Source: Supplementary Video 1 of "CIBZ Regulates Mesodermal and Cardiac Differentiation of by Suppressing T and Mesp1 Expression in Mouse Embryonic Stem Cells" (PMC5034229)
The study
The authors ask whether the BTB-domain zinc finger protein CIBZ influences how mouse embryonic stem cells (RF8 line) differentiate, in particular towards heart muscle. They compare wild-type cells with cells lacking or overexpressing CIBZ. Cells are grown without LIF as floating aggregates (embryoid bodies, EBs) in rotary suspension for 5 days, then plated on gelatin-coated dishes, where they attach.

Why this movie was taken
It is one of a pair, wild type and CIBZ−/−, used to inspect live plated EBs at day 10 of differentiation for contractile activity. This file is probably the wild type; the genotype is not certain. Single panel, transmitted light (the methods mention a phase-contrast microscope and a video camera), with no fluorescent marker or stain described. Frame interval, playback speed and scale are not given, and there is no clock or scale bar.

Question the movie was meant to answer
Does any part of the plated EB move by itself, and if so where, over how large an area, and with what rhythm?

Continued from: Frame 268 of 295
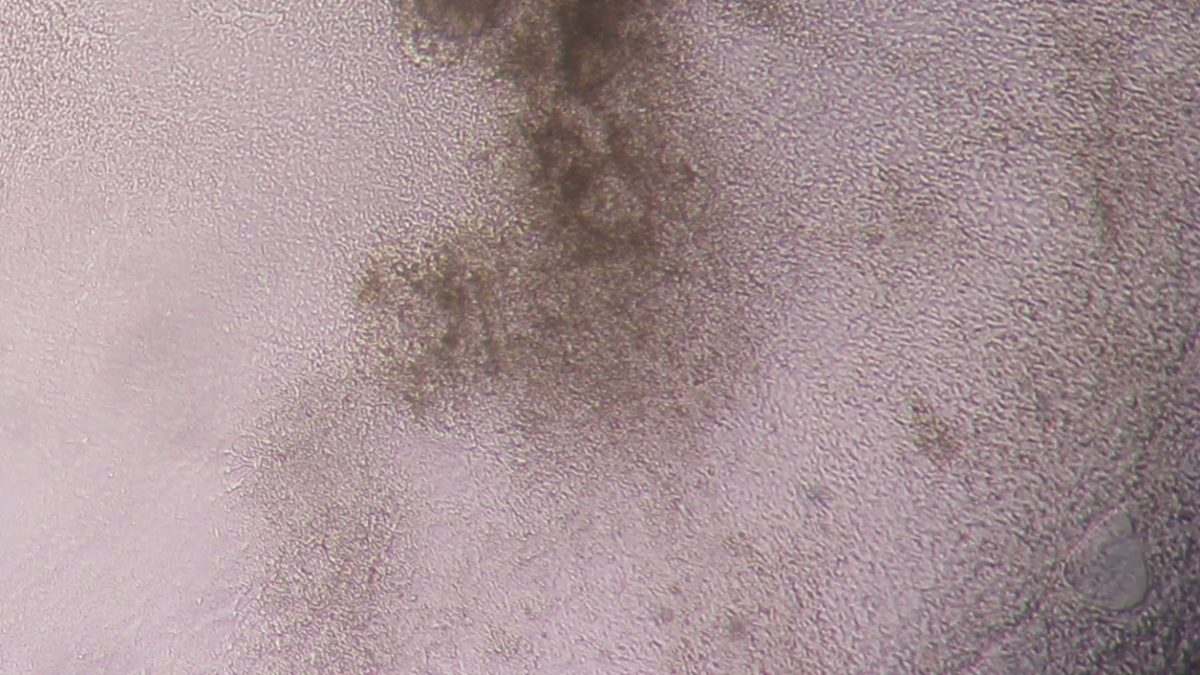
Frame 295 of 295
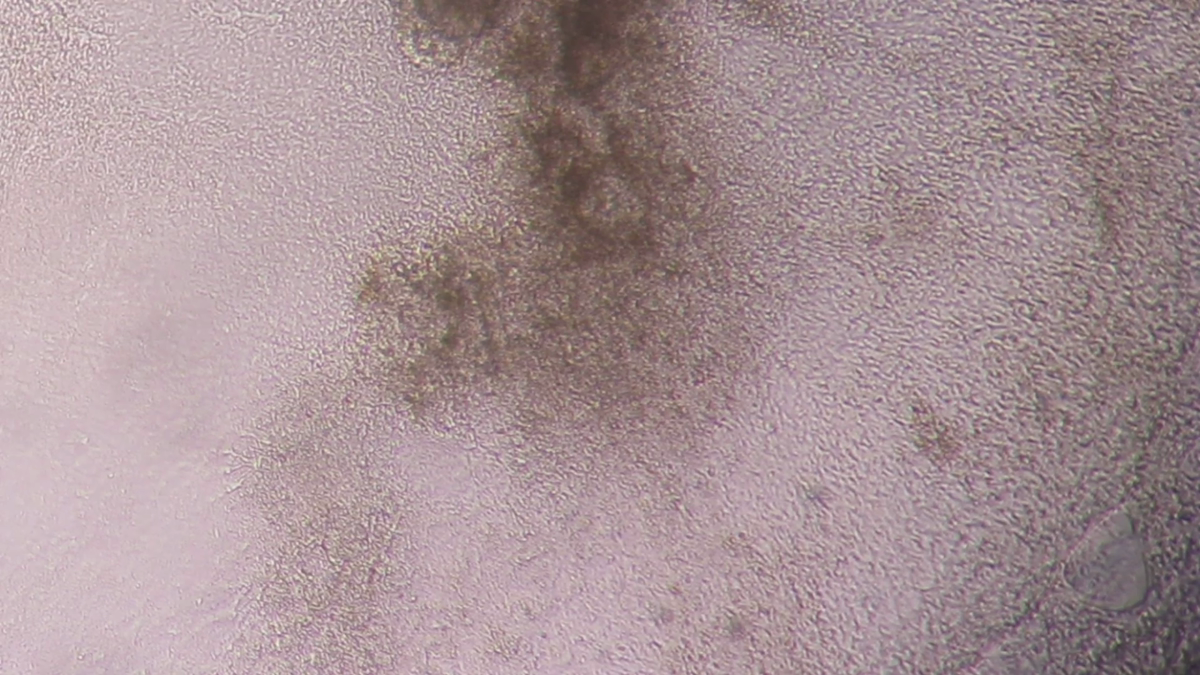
The patch relaxes from its eighth beat and the movie ends in the following rest. Half of the shortening is gone by frame 270 or 271 and nearly all by about frame 275, with the cells back in their resting spacing. From frame 289 the whole field shifts together by less than half the beat's displacement. Ridge, lobe and outgrowth all move the same way, so this is the dish or camera and not contraction.

No ninth beat appears, but only 27 frames have passed since the last peak and the shortest interval was about 30, so the patch has not evidently stopped. Over the whole movie eight beats occurred at one site. The embryoid body therefore contains working contractile cells, very probably cardiomyocytes, that pace themselves and act together. Their identity still needs markers such as cardiac troponin T. One embryoid body also cannot show how CIBZ affects cardiac differentiation.

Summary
This embryoid body has attached and spread into a sheet around thick remnants of the original aggregate. A small patch of it beats on its own, on the slope where the ridge thins into the granular outgrowth. Eight beats peak near frames 13, 48, 84, 121, 157, 202, 238 and 268. In each, cells are drawn together by only about one fortieth of the width of the ridge's pale rounded area, then return. The pull rises in about four frames and is mostly released in five to seven, followed by a longer rest. This is the form expected of a cardiac twitch: calcium triggers sarcomere shortening quickly, and calcium removal with elastic recoil relaxes it more slowly.

Movement converges on two neighbouring centres, one just below the ridge's lower edge and one farther out. In the seven beats after the first, whose onset is poorly resolved, the outer centre leads by about 1.5 frames, so one coupled patch is more likely than two independent ones. The ridge border beneath the pale area is tugged. The dense knot, side lobe, dense clump, radiating margin and cyst-like structure take no visible part; the knot's changing sharpness matches a flicker shared by the whole field. A uniform shift after frame 289 is dish or camera movement. Cardiomyocytes are the likely source, though no marker identifies them.

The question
Yes, part of this embryoid body moves by itself. The beating patch is about four to five times as long and three times as wide as the pale rounded area. Tissue moving by at least half the peak displacement covers only about 1.5% of the field, and weaker tugging extends to roughly 3%. Peaks are 35, 36, 37, 36, 45, 36 and 30 frames apart, a mean of about 36, so the rhythm is sustained but somewhat irregular. The frame interval is unknown, so no rate in beats per minute follows. If the file runs in real time at 25 to 30 frames per second, the rate would be about 40 to 50 per minute, close to the 43 per minute counted in purified mouse ES-derived cardiomyocytes (PMC4575154).

The authors' legend for the presumed file describes spontaneous beating of wild-type embryoid bodies, which agrees. The companion movie, presumably CIBZ−/−, also beats, about every 10 frames and over a wider area. Frame rates may differ and there is one embryoid body in each, so neither the rate nor the area can be credited to CIBZ. Counts over many bodies are needed. Very weak beating elsewhere, or outside the field, is not excluded.

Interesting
First, the outer part of the patch repeatedly contracts before the part nearer the ridge. It could contain the pacemaking cells, with excitation spreading through gap junctions; a slower mechanical response of thicker tissue could also give the delay. Confidence is high that the order is real, moderate that it reflects conduction. Fast voltage or calcium imaging, a gap-junction blocker, or a cut between the two centres would test this.

Second, intervals vary from 30 to 45 frames, yet beat size hardly changes. Pacing may therefore be variable while each triggered twitch is already fully recovered. Confidence is moderate with only eight beats. Longer recordings with calcium imaging, plus ivabradine against the pacemaker current or ryanodine against store release, would show what sets the timing. In embryonic mouse heart cells store release is the main pacemaking source (PMC5789715).

Third, the smooth, clear, rounded structure in the outgrowth keeps its outline through every beat. It could be a fluid-filled cyst lined by epithelium, perhaps endodermal; a bubble or debris is possible. Confidence is low to moderate. Focal sections, E-cadherin with SOX17 or GATA4 staining, and following its volume over hours would test this.

